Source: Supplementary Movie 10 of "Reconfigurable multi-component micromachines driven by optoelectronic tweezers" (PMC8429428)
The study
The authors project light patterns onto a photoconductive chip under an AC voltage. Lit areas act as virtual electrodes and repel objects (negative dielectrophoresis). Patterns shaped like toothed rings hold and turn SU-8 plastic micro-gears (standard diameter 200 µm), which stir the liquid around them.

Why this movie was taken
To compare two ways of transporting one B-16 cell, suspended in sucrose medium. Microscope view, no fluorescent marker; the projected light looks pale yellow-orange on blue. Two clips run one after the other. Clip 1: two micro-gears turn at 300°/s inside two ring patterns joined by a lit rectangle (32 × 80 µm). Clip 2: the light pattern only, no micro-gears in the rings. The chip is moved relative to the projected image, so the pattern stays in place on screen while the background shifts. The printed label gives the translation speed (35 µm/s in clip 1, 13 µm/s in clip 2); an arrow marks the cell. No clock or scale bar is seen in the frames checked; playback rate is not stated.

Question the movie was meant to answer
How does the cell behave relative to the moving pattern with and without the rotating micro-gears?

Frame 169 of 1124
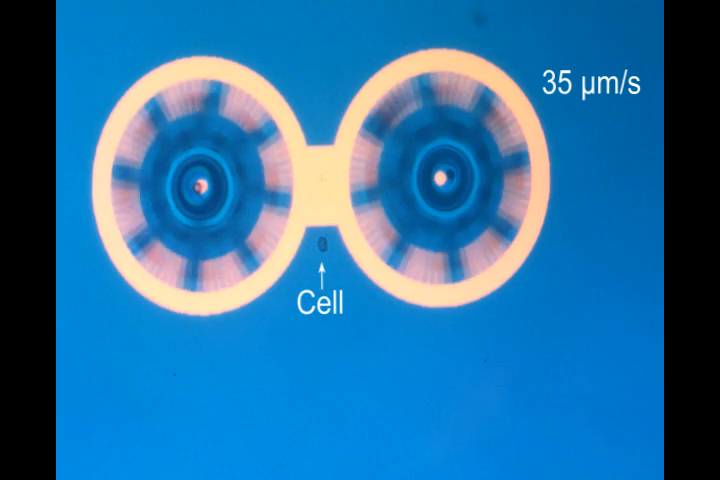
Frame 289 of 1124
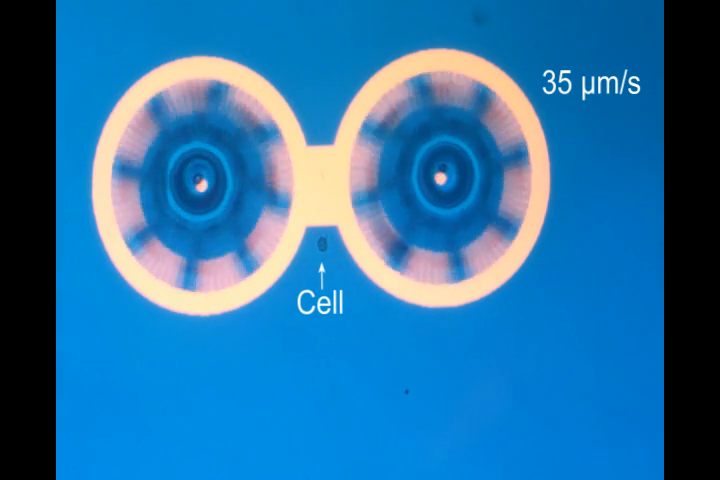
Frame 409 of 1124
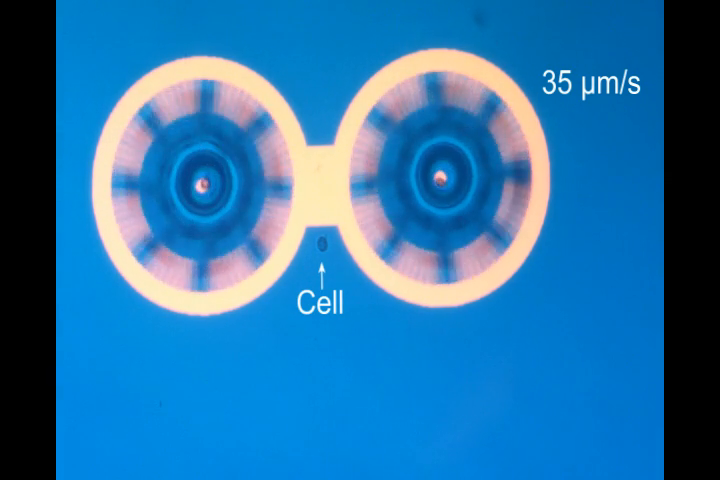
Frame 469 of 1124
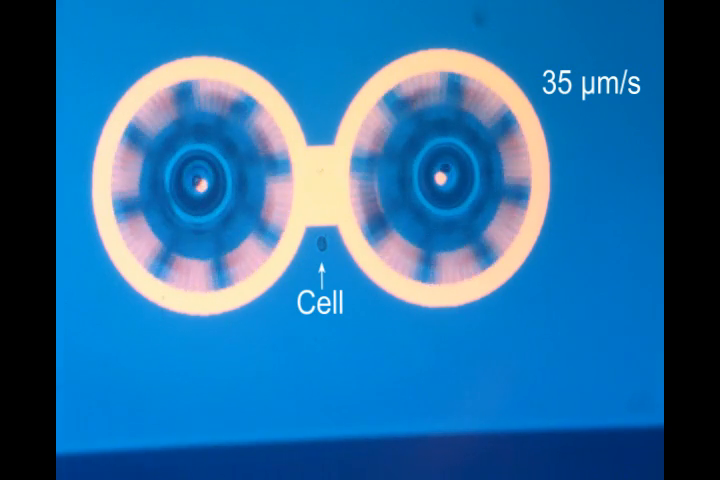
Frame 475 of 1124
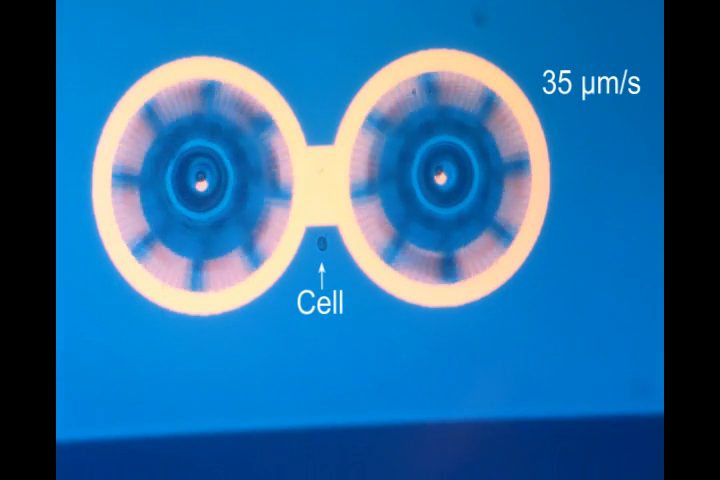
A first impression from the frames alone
The cell rides farther from the light with gears, although it travels faster. Seen: the cell's gap from the bridge is about 10 µm with gears during fast travel, but about 5-7 µm with light alone during slower travel. Established: Stokes drag rises with speed, so a cell held only by repulsion should sit closer to the light when moved faster. Inference: the gears probably add an outward push or shield the cell from oncoming liquid. The facing teeth sweep toward the cell's side, which fits a jet out through the notch. Cell size, height, voltage and cell identity may differ between clips, so this is suggestive only.

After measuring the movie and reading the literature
Cell sits farther from light with gears
In one clip each, a cell pushed with spinning gears rides about 3-4 micrometres farther ahead of the light than a cell pushed by light alone, although it moves faster; gears drive an outward flow, but whether that causes the gap is untested.

A cell pushed by a repulsive light edge should sit closer to it when moved faster, because more drag must be balanced. The first reader saw the opposite between two clips. There is one cell per clip, and the test that would settle the cause, the same cell at matched speed and voltage with gears turning, stopped and absent, does not exist in these movies.

The gap itself is real. Clear space is 11.1 µm with gears and 6.6 µm with light alone. About a third of that is the lit edge lying farther out in clip 2; from the bridge midline the difference is about 2.9 µm. It is not constant: after frame 1050 the light-only cell wobbles, and in 6 of 37 frames reaches the with-gears range without any gears.

Clip 1 shows how the gap responds in one cell. As the stage speeds up from about 30 to 60 µm/s (30 fps assumed) the gap shrinks, and at the single stop it grows by 4 µm. That fits drag. Measured speeds do not match the labels: clip 1 passes through its 35 µm/s, clip 2 reads about 20 rather than 13, and clip 2 has no clock.

Do the gears push the cell outward? A flow of the right direction exists: one bead in Movie 9 travels at about 18 µm/s at the matching distance, Movie 11 beads go the same way, and two light-only controls show none. Scaled to 300°/s, 13-15 µm/s is expected (inference). This is not enough at the measured speeds: at its fastest the clip 1 cell should carry more net load than the clip 2 cell, yet is still 2-4 µm farther out. After the stop it should also have been carried away, but stayed. Unequal cells, height or light could fill the difference. Unequal voltage has no direct support, since Methods give 30 Vpp unless stated, though Fig. 4f uses 5-20 Vpp.

The first reader's tooth-direction argument fails as stated: the on-screen rotation is strobed and opposite to Fig. 4d, although the direction drawn there does point towards the cell.

The paper (PMC8429428) gives the general mechanism and the speed gain; Fig. 4d,e show the gap uncommented. What is left as new is one gap comparison, one trend and one stop: a modest, confounded result of a known kind.

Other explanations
1. CLIP DIFFERENCES ALONE (about 25%). For: n = 1 cell per clip, different apparent size, larger and brighter lit edge in clip 2, unmatched speeds; the light-only cell briefly reaches the with-gears gap without gears. Against: outward flow of the right sign in Movie 9; Methods default implies equal voltage.

2. GEAR PUSH ALONE (about 15%). For: right sign, and near the 18 µm/s gain in maximum speed at 20 Vpp in Fig. 4f. Against: net-load arithmetic; and after the stage stop the cell moves only 4 µm and stays, whereas an outward jet plus repulsion should carry it on. A dark band about 95 µm ahead may block flow, or the cell may stick; untested.

3. SHELTERING by gears dragging liquid along (about 10%). For: after the stop the cell moves out at only about 15 µm/s. Against: the stage stops over several frames and many displayed frames are duplicates, so this speed is a poor test.

4. LIGHT-EDGE ARTEFACT. Accounts for about one third of the 4.4 µm, not the rest.

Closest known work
PMC8429428 (source, opened): nearest. Same clips and same general mechanism, gear flow added to OET repulsion. Differs: reports maximum speed, not stand-off distance. Left as new: only the measured gap difference (1 cell against 1), its fall during the speed rise, and one outward shift at a stop.

PMC10972513 (opened): light-induced DEP on yeast and Candida; Stokes drag equated with DEP force, fastest nearest the light edge. Same: distance sets force. Differs: attraction, no gears.

PMC6418258 (opened): light-driven rotors hold and move targets by flow. Differs: optical tweezers, no repulsive edge.

Zhang et al. 2018, 'Escape from an Optoelectronic Tweezer Trap', cited in the supplement: possibly closer, not found by search, not read.

PMC12245005, PMC11914063: seen in search only, not opened.

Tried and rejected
Pure edge artefact: rejected, as the cell-centre difference of 2.8-2.9 px survives four thresholds and the midline reference. Playback change behind the speed rise in clip 1: rejected by steady gear rotation. Reading tooth direction from the screen: rejected; on-screen rotation is opposite to Fig. 4d, and +31.7° per update at about 30 fps fits 300°/s in the drawn direction. Voltage difference as a favoured cause: lowered after reading the 30 Vpp default. Tracer flow in the notch: not measured; the marks tracked were away from the notch. An early scale from a wrong axle position was replaced by the ellipse fit.

